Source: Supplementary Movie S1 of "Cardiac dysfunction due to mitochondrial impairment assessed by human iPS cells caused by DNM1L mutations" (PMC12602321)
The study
The authors made induced pluripotent stem cells from two children with DNM1L mutations (the gene encodes Drp1, a protein of mitochondrial division), turned them and healthy-donor cells into heart muscle cells (hiPS-CMs), and compared their mitochondria, calcium and motion.

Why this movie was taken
It is one of 15 movies from the motion analysis, sharing a single caption: hiPS-CMs at steady state (Pre) and after isoproterenol, a drug used to raise beat rate (0.03, 0.1, 0.3 and 1.0 µM, 5 min each). Three cell lines and five conditions would give 15. By file order this is probably the healthy control before the drug, but neither the caption nor the frames says so; line and dose are unsure. Single panel, phase contrast, no fluorescent marker, 4× objective, SI8000 live imaging system. The cells are in a 24-well plate. Recordings were 10 s at 150 frames/s; the file has 300 frames, about 145 distinct, and no printed clock. Scale bar 200 µm.

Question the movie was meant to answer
How does the cell layer move over time: where, how often, how fast, and how regularly?

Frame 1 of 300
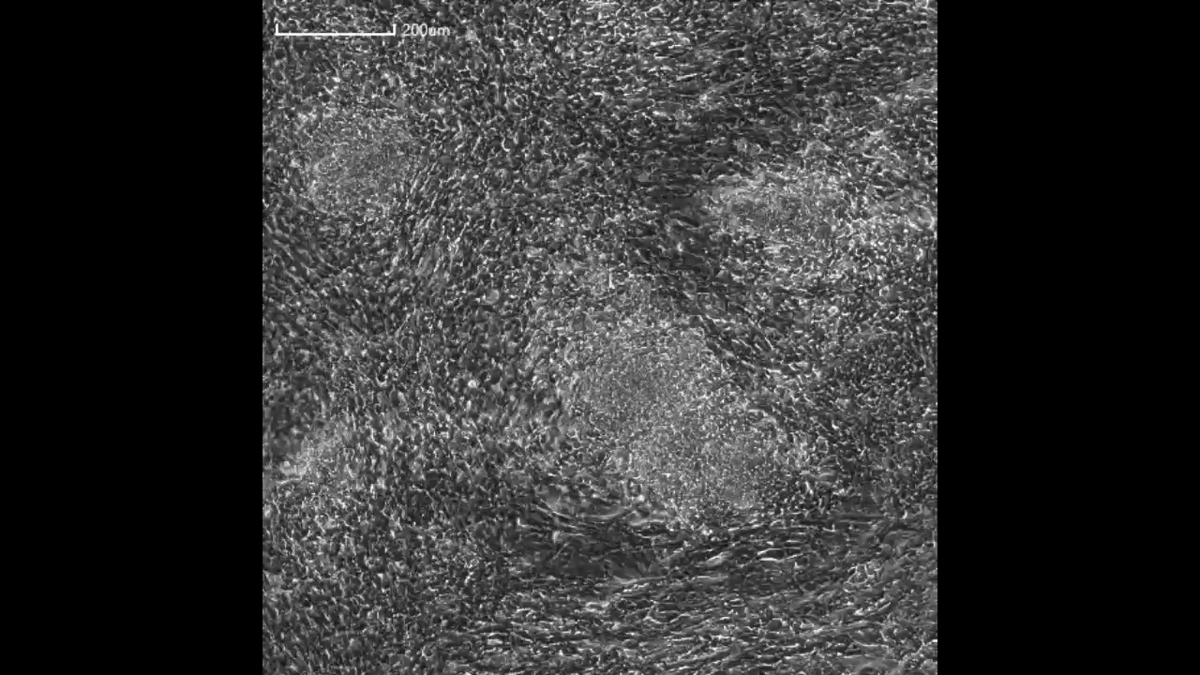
These heart muscle cells have grown into a confluent sheet with no obvious bare gaps, so neighbours can pull on one another and probably share electrical signals. In hiPS-CM cultures generally, some cells depolarise spontaneously and the action potential spreads through gap junctions. Calcium entering through L-type channels then releases more from the sarcoplasmic reticulum, and sarcomeres shorten until SERCA and the sodium-calcium exchanger clear the calcium. Mitochondria supply the ATP for both crossbridges and pumps, which is why losing Drp1-driven mitochondrial division could alter the beat. Isoproterenol would act through beta-adrenergic receptors and cAMP to quicken pacing and relaxation; this recording is probably the undrugged healthy control, so it would give the baseline rate, speed and regularity.

The sheet is not uniform. Elongated cells lie parallel in bands, most clearly below the large central patch and along its upper flank, while elsewhere orientation is mixed. Several finely granular patches, each 150 µm or more across, are probably thicker or more densely packed cells, though non-muscle cells cannot be excluded without a marker. Such differences could make shortening direction and stiffness vary locally. One frame cannot show whether the sheet is resting or contracting; that needs displacement over time.

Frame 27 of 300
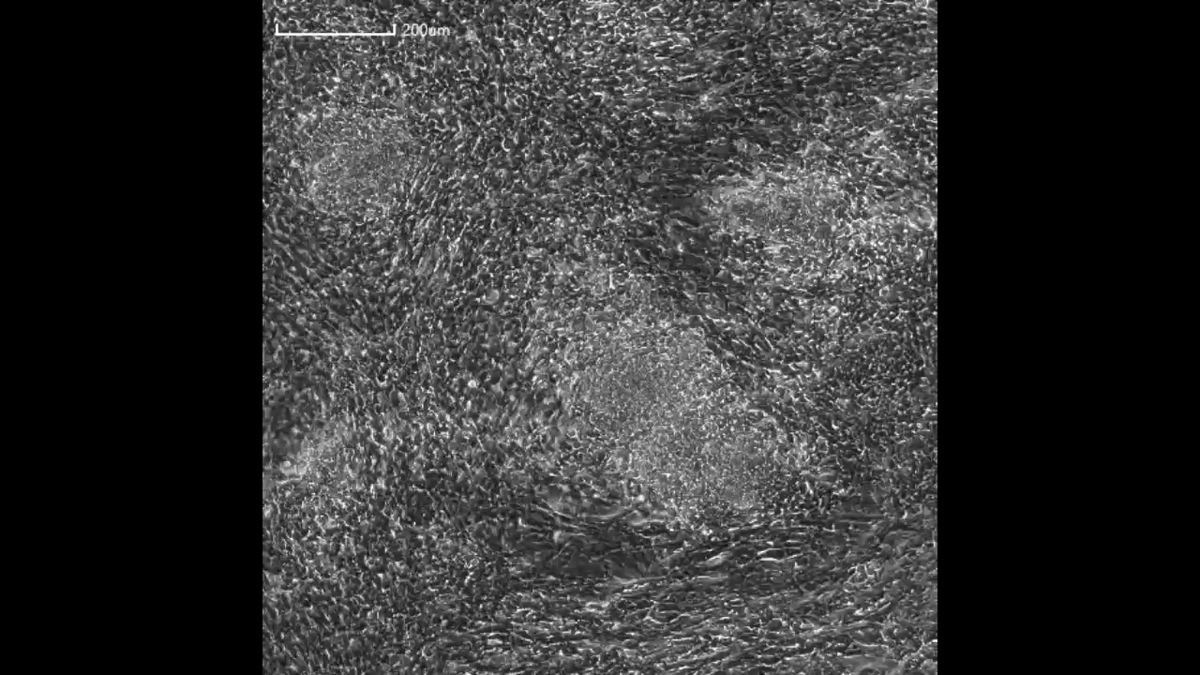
The sheet rests for almost this whole interval, most simply because the cells are in diastole, with cytosolic calcium low and few crossbridges pulling. Cells at the upper tip of the central patch and in the dark band beside it shift by no more than about 0.3 µm for the first 0.87 s, if the file spans the full 10 s evenly. No brief twitch interrupts this pause.

At the very last moment the quiet breaks. Cells along the patch's lower-left flank have just moved by about 2 µm, while the band has moved less than 1 µm and the tip barely at all. That probably marks calcium release and the first shortening, but it cannot show where the impulse starts, since cells can be pulled by neighbours.

Spontaneous beats in hiPS-CM cultures are often a second or more apart, so a rest this long fits a pause in which pacemaking cells drift toward threshold. It gives a firm resting position, but no rate or regularity yet.

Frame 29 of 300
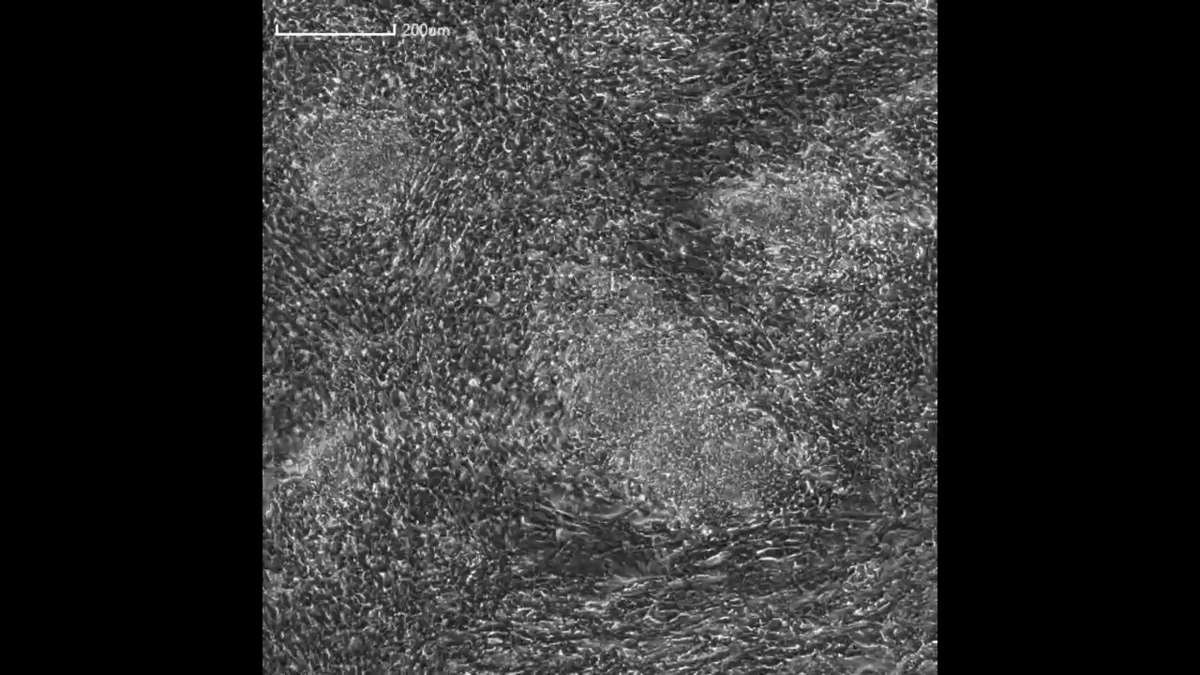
The quiet phase ends and the sheet contracts toward the central patch from at least two sides. Cells at the patch's upper tip move about 5 µm and those in the adjacent dark band about 7 µm, down along the patch's upper flank. Cells on its lower-left flank move about 7 µm from another direction, also toward the patch. The patch's core moves only 1–2 µm or less, and the parallel cells below it about 2 µm or less. Such convergence rules out drift of the whole plate. Roughly half to two-thirds of the shift is already present at the midpoint.

If the file spans 10 s evenly, this takes about 0.07 s, a speed that fits crossbridges engaging as cytosolic calcium rises rather than cell migration. In the band the movement runs roughly along its long axis, so aligned sarcomeres there may be directing the pull. Displacement cannot separate active shortening from passive stretch, so the moving regions need not be the pacemaking site. Peak and relaxation are still to come, so calling this a beat is provisional.

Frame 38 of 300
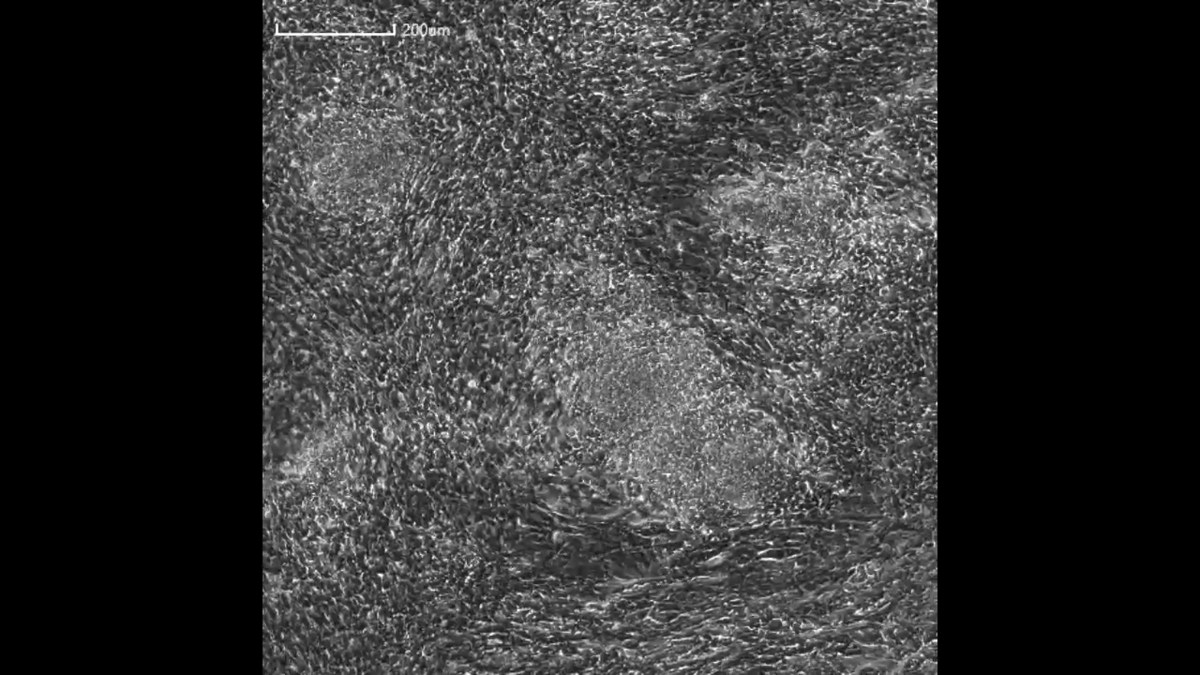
The sheet finishes contracting and relaxes, so the movement first seen in the last note is now established as a beat. The tip gains little more and peaks near 6 µm, but the dark band and the lower-left flank go on to about 8–9 µm. Peak comes about 0.07 s after the last note, if the file spans 10 s evenly. The cells then travel back the way they came and lie within about 0.4 µm of rest by the end.

The pull stays above half its peak for about 0.18 s, and most of the return takes another 0.1–0.15 s from the peak. Probably SERCA and the sodium-calcium exchanger have lowered cytosolic calcium, crossbridges detach, and stretched titin and neighbouring cells recoil the tissue. The band returns about as fast as it was pulled, near 100 µm/s each way, while the tip returns more slowly than it was pulled. The granular core of the central patch hardly moves throughout, so it is either stiff, pulled evenly from its sides, or both. One beat still gives no rate or regularity.

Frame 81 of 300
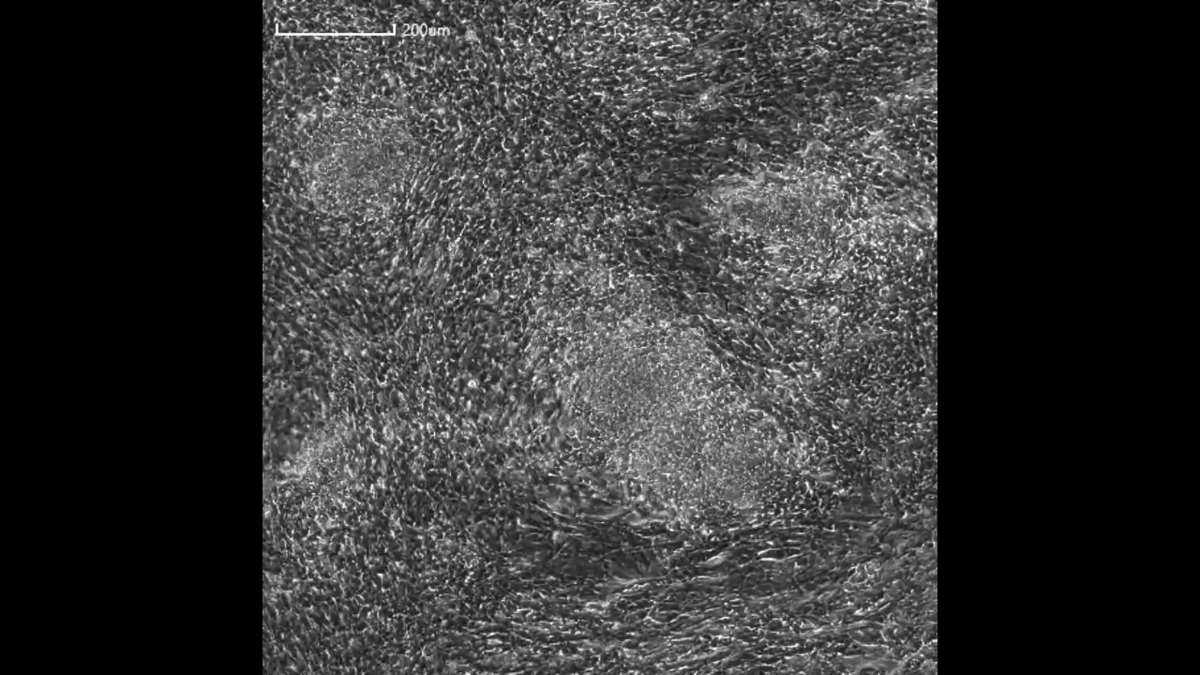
The sheet rests for nearly a second, then beats a second time and relaxes again. Cells at the tip of the central patch are pulled about 6 µm and those in the adjacent dark band about 9 µm, down along the band as in the first beat. The lower-left flank again moves about 8 µm toward the patch. Every region retraces the first beat in direction and size, so the contraction pattern is a stable property of the tissue, probably set by cell alignment, stiffness and attachments.

If the file spans 10 s evenly, the two contractions are about 1.29 s apart, or 47 per minute, which fits slow spontaneous pacing and the quiet opening. The twitch again stays above half its peak for about 0.18 s, so most of each cycle is diastole. Two beats cannot establish regularity. The resting layout returns to within a fraction of a micrometre, so titin, matrix and attachments probably restore the same length, with no lasting rearrangement or sustained contracture.

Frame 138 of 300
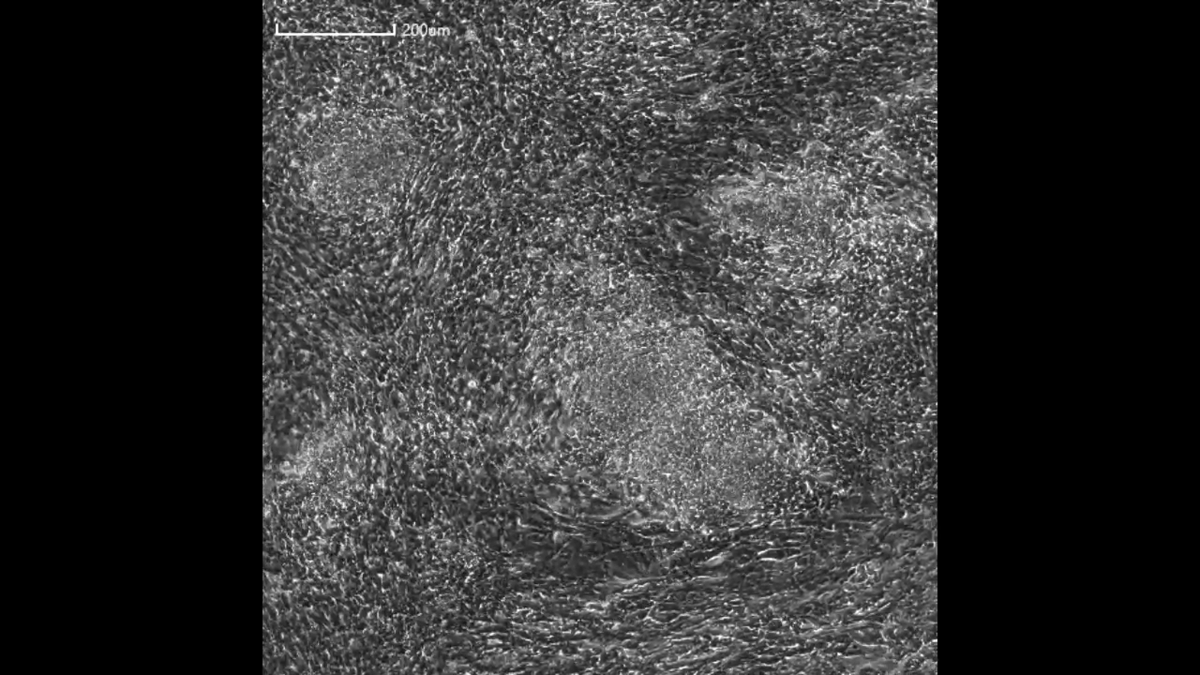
The sheet beats a third time and returns to the same resting layout, so spontaneous contraction is now clearly repetitive. The dark band again travels farther than the tip of the central patch, about 9 against 6 µm, down along the band, while the lower-left flank closes on the patch from its own side. The twitch lasts under about 0.3 s from first movement to rest, if the file spans 10 s evenly, as in the earlier beats.

This contraction follows the second by about 1.18 s, against 1.29 s before, so the mean rate is near 49 per minute. The difference of about 0.1 s is larger than the timing error, and probably reflects ordinary variation in how quickly pacemaking cells reach threshold. The shorter pause costs nothing visible in displacement, which suggests the sarcoplasmic reticulum has refilled well before the next firing, although calcium is not measured here. Complete return leaves a long diastole.

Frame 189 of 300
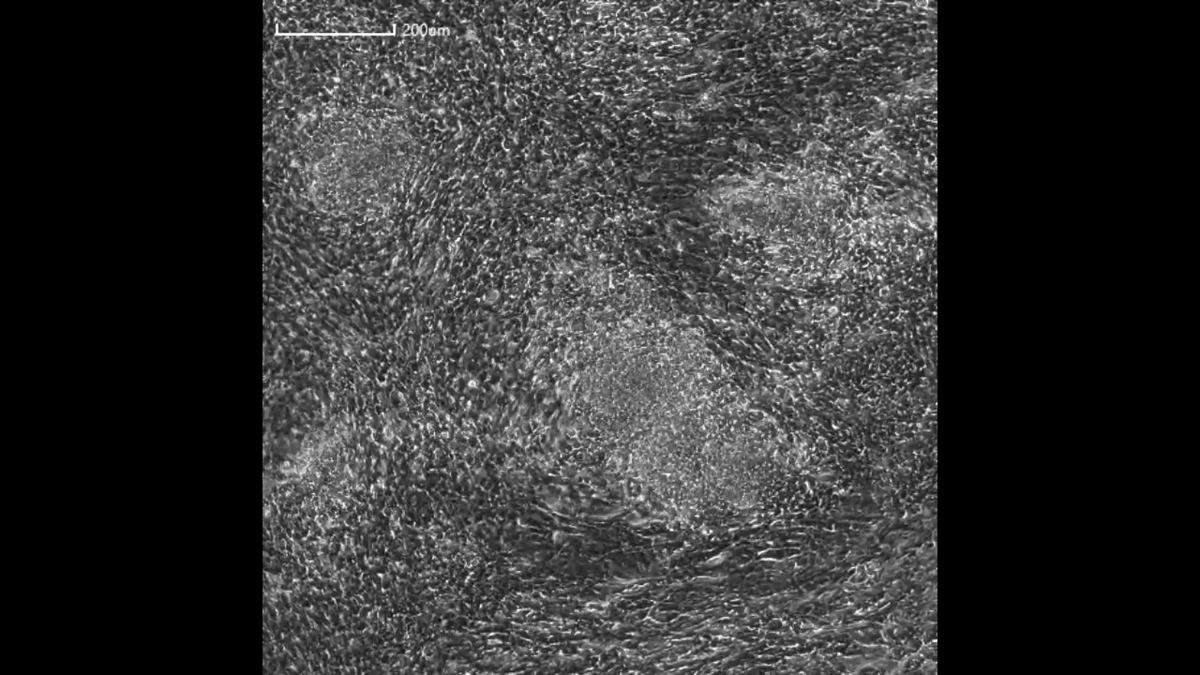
The sheet beats twice in this interval, once at the start and once late, and rests in the same layout between and after. Cells in the dark band are pulled about 9 µm and those at the tip about 6 µm, down along the band, with the lower-left flank moving about 8 µm toward the central patch. Both beats reproduce the earlier pattern almost exactly, so the same cells pull on the same neighbours each time.

If the file spans 10 s evenly, the intervals are about 1.25 and 1.24 s, or 48 per minute, so there is no pause and no skipped beat. Each twitch falls from its peak to near rest in about 0.15 s, consistent with prompt calcium removal and crossbridge detachment. The constant size and duration of the beats, and the matching resting positions, argue against accumulating contracture or fatigue. That suggests ATP supply meets demand at this rate, though motion does not measure it.

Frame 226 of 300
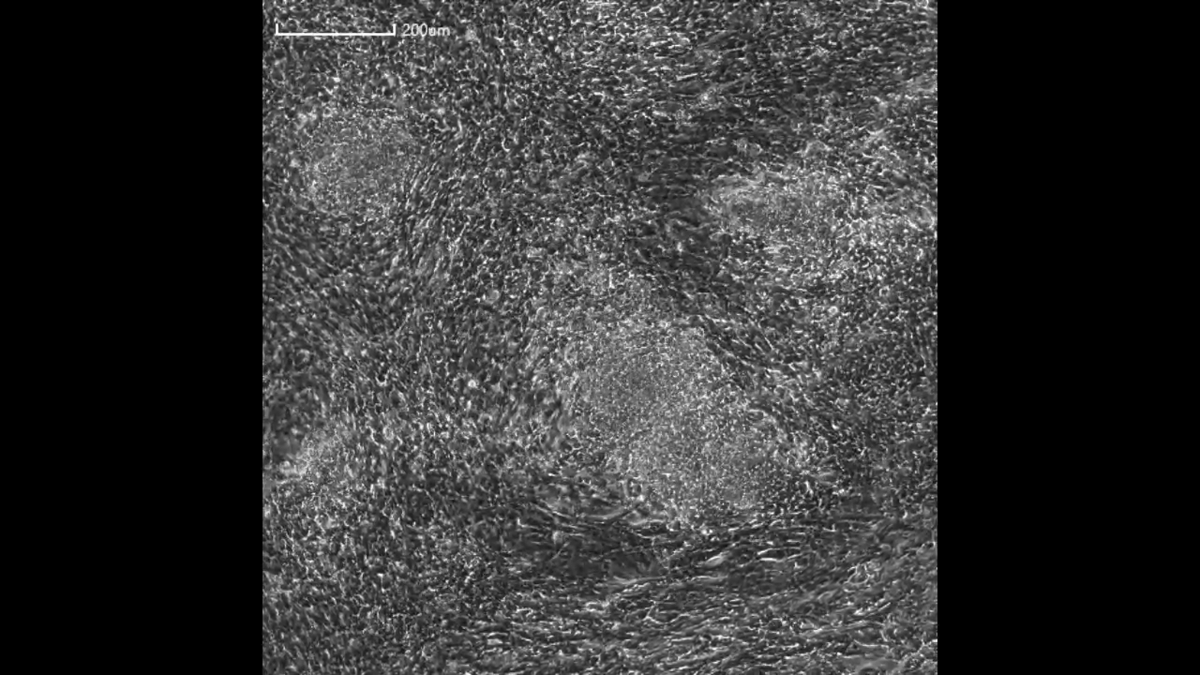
The sheet beats once more and relaxes fully, with the same pattern of pull. Cells in the dark band move about 9 µm obliquely down along it, and cells at the tip of the central patch and just to its left about 6 µm. Farther left the movement fades to about 3 µm. The cores of the granular patches move only 1–2 µm or less. Tissue along the edges of the central patch, and between the band and the neighbouring patch, loses roughly 5–8% of its area at peak, while tissue behind the moving cells is stretched by a few per cent. The strongest shortening therefore lies where moving cells meet the still patches, although area change alone cannot tell active shortening from compression by neighbours.

If the file spans 10 s evenly, this beat follows the previous one by about 1.21 s, within the earlier range, so pacing has neither quickened nor paused. The cells are back at rest about 0.2 s after peak. Unchanged resting positions again give no sign of contracture.

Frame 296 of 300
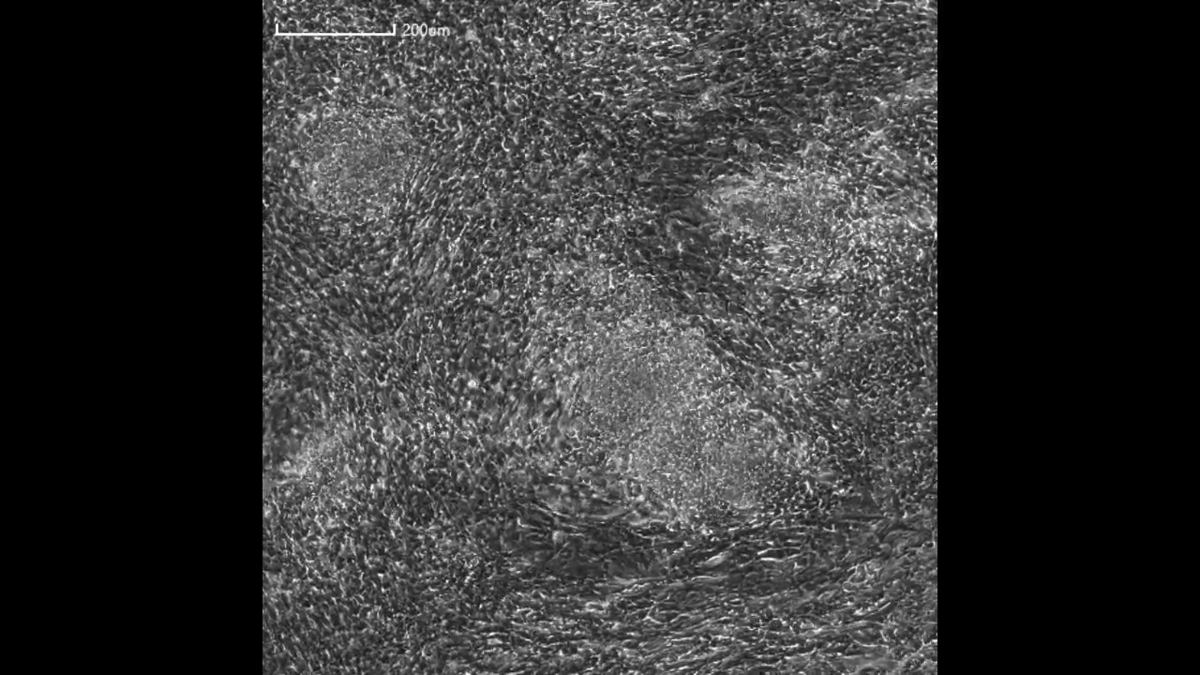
The sheet contracts twice in this interval, near its middle and near its end, and relaxes each time to the same resting layout. Cells at the tip of the central patch are pulled about 6 µm and those in the dark band about 9 µm, down along the band, with the lower-left flank again moving about 8 µm toward the patch. Each twitch stays above half its peak for about 0.18 s and is over within about 0.3 s, consistent with calcium removal and crossbridge detachment.

If the file spans 10 s evenly, these beats follow the sixth at intervals of 1.22 and 1.23 s. Over all eight beats, the seven intervals run from 1.18 to 1.29 s and average 1.23 s, or 49 per minute. That is steady slow pacing with no missed beat. Displacement and duration do not change from first beat to last, so nothing here suggests fatigue or alternating strong and weak beats. Drug status cannot be read from the rate of one recording.

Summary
The confluent heart muscle sheet beats spontaneously and regularly. In cardiomyocytes generally, pacemaking cells fire, gap junctions spread the action potential, calcium drives sarcomere shortening, and calcium removal plus elastic recoil restore resting length. Only the motion is visible here.

If the file spans 10 s evenly, the cells rest for about 0.9 s and then contract eight times, peaking near 1.0, 2.3, 3.5, 4.7, 6.0, 7.2, 8.4 and 9.6 s. In each beat the cells close on the central granular patch from at least two sides. The dark band and the patch's tip move down along the upper flank, while the lower-left flank moves in from its own side.

Each pull stays above half its peak for about 0.18 s and is over in about 0.3 s. The tissue then lies still for about 0.95 s, always in the same layout. Nothing suggests contracture or drift. Mitochondrial state and calcium cannot be read from this recording.

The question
Where: about two-thirds of the field moves more than 2 µm at peak. The dark band moves most, about 9 µm, then the lower-left flank, about 8 µm, and the patch's tip, about 6 µm. The cores of three granular patches and most of the parallel cells below move about 2 µm or less.

How often and how regularly: seven intervals run from 1.18 to 1.29 s and average 1.23 s, or 49 per minute, varying by about 3%. Beat size and duration are nearly constant.

How fast: the strongly moving regions reach roughly 85 µm/s on both pull and return, and single places in the band about 100 µm/s. At about 33 ms per frame these are probably underestimates. Frame 29 shows the pull, and 81, 189 and 296 show restored rest.

The paper's second and fifth movies show this same field beating at about 53 and 120 per minute, the fifth with about half the displacement. That fits a rising isoproterenol series with this movie at its slow end, probably before the drug, but the files do not say so. One movie cannot establish a genotype or drug effect.

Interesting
First, the sheet converges on a patch that barely moves. Tissue at its edges loses roughly 5–9% of its area at peak, while tissue behind the moving cells stretches by a few per cent. The pattern is certain, but the cause is not: the patch could be a strong, balanced contractor or a stiff anchor. Traction force microscopy and sarcomere labelling would separate these.

Second, the granular patches may be thicker muscle or non-muscle cells that load their neighbours. That all three hardly move fits either. Staining for cardiac troponin T and vimentin, with confocal depth measurement, would test it.

Third, the band and the lower-left flank, on different sides of the patch, reach half-peak within about 5 ms of each other in every beat. In similar hiPS-CM sheets the paced impulse travels at about 0.2 m/s, and spontaneous contraction starts at several sites although excitation spreads from one region (PMC7511828). At that speed an impulse would cross this field, about 1.1 mm wide, in about 6 ms, so near-simultaneous motion fits fast electrical coupling and cannot locate the pacemaker. Voltage imaging of the original 150 frames/s preparation, with and without gap-junction block, would test this. Partial SERCA inhibition would test whether calcium removal limits the return, which here is about as fast as the pull.

